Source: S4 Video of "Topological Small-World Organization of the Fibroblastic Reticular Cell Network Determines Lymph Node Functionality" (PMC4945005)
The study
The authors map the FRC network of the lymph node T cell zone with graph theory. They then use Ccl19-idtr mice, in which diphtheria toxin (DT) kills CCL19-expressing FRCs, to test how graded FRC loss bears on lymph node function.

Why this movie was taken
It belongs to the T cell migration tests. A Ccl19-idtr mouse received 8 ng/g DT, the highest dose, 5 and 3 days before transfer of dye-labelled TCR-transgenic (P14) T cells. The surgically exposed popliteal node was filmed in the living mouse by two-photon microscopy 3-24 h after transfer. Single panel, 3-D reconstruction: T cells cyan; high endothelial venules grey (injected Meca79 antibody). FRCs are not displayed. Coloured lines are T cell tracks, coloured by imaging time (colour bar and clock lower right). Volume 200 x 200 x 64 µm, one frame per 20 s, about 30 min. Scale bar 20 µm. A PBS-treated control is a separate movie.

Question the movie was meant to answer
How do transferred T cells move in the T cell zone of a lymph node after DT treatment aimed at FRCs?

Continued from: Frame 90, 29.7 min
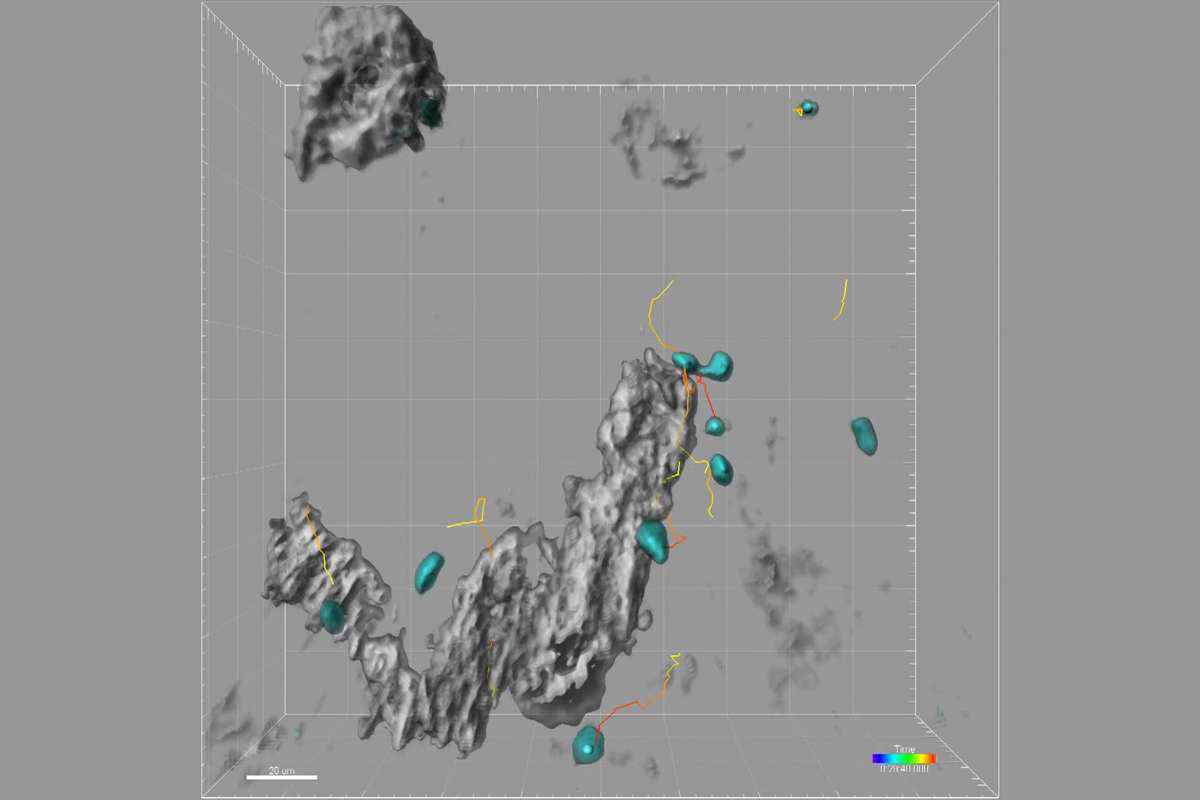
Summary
T cells crawl through the lymph node T cell zone by amoeboid protrusion and contraction, normally promoted by FRC-derived CCL19/CCL21 and guided by the FRC network. After DT, the few T cells in view still do this, but unevenly. From 0 to 6 min, short runs near 10 µm/min alternate with stalls. From 8 to 13 min, stalled cells restart, often reversing or turning sharply, so most pauses are not permanent motor failure. From about 15 to 21 min crawling is fastest: one cell follows the left venule's edge for nearly 60 µm at about 14 µm/min. By 23.3 min, three cells gather beside the central HEV; by 26.3 min they have dispersed. At 29.7 min, moving cells and a long-stalled one still lie tens of micrometres apart. Meca79-accessible PNAd persists on HEVs throughout; the right venule's fading from 13.7 min is a rendering threshold, since its surface returns for single frames near 20 min. No T cell is clearly seen leaving the blood.

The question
After DT, T cells remain motile but slower, with more pausing. Peaks of 10–20 µm/min reach the intact-node range. In projection, median track speed is about 7 µm/min here, against about 10 µm/min in the PBS movie; near-stationary steps (below 4 µm/min) make up about 39% against 20%; and median net travel over 2 min is about 8 against 11 µm. Turning is not increased: tracks over 2 min are about as straight, and reversals no more frequent. T cells are also about four times sparser, which could reflect entry, retention, numbers transferred or the region chosen. This fits loss of FRC-derived motility cues, but it is one field per condition, older track segments disappear, and cells leave the imaged depth. More of these cells lie near HEVs, where PBS cells also crawl more slowly; cells near HEVs after DT are slower still. With no FRCs displayed, the cause cannot be shown here.

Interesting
1. One T cell between the left and central venules, apparently the same throughout, stays within about 14 µm for 30 min while reshaping, part of that being tissue drift. It may lack local chemokine or scaffold, be held by a dendritic cell, or be unhealthy. The confinement is fairly certain, the cause unknown. Imaging labelled dendritic cells, FRCs and a calcium or viability reporter would help.

2. Several striking runs hug HEVs, and neighbours move in opposite directions at 26.3 min. Yet cells close to HEVs are not faster overall than cells farther away, so the vessels look like places to crawl along, not accelerators. Surviving perivascular stroma may provide the track. In intact popliteal nodes T cells crawl between endothelium and FRC sheath at about 5 µm/min (PMC9715433), slower than the best wall runs here. Confidence is low for the mechanism. 3-D distance analysis with surviving stroma and CCL21 stained would test it.

3. Some T cells double back close to their own route (8.3 and 23.3 min), so speed adds little new territory. Since turning does not exceed the PBS movie, reduced exploration comes mainly from slow or stopped crawling, which suggests weaker motility cues more than lost direction. Confidence is moderate, as tracks here are few. Turning angles and mean squared displacement in 3-D across DT doses would decide.

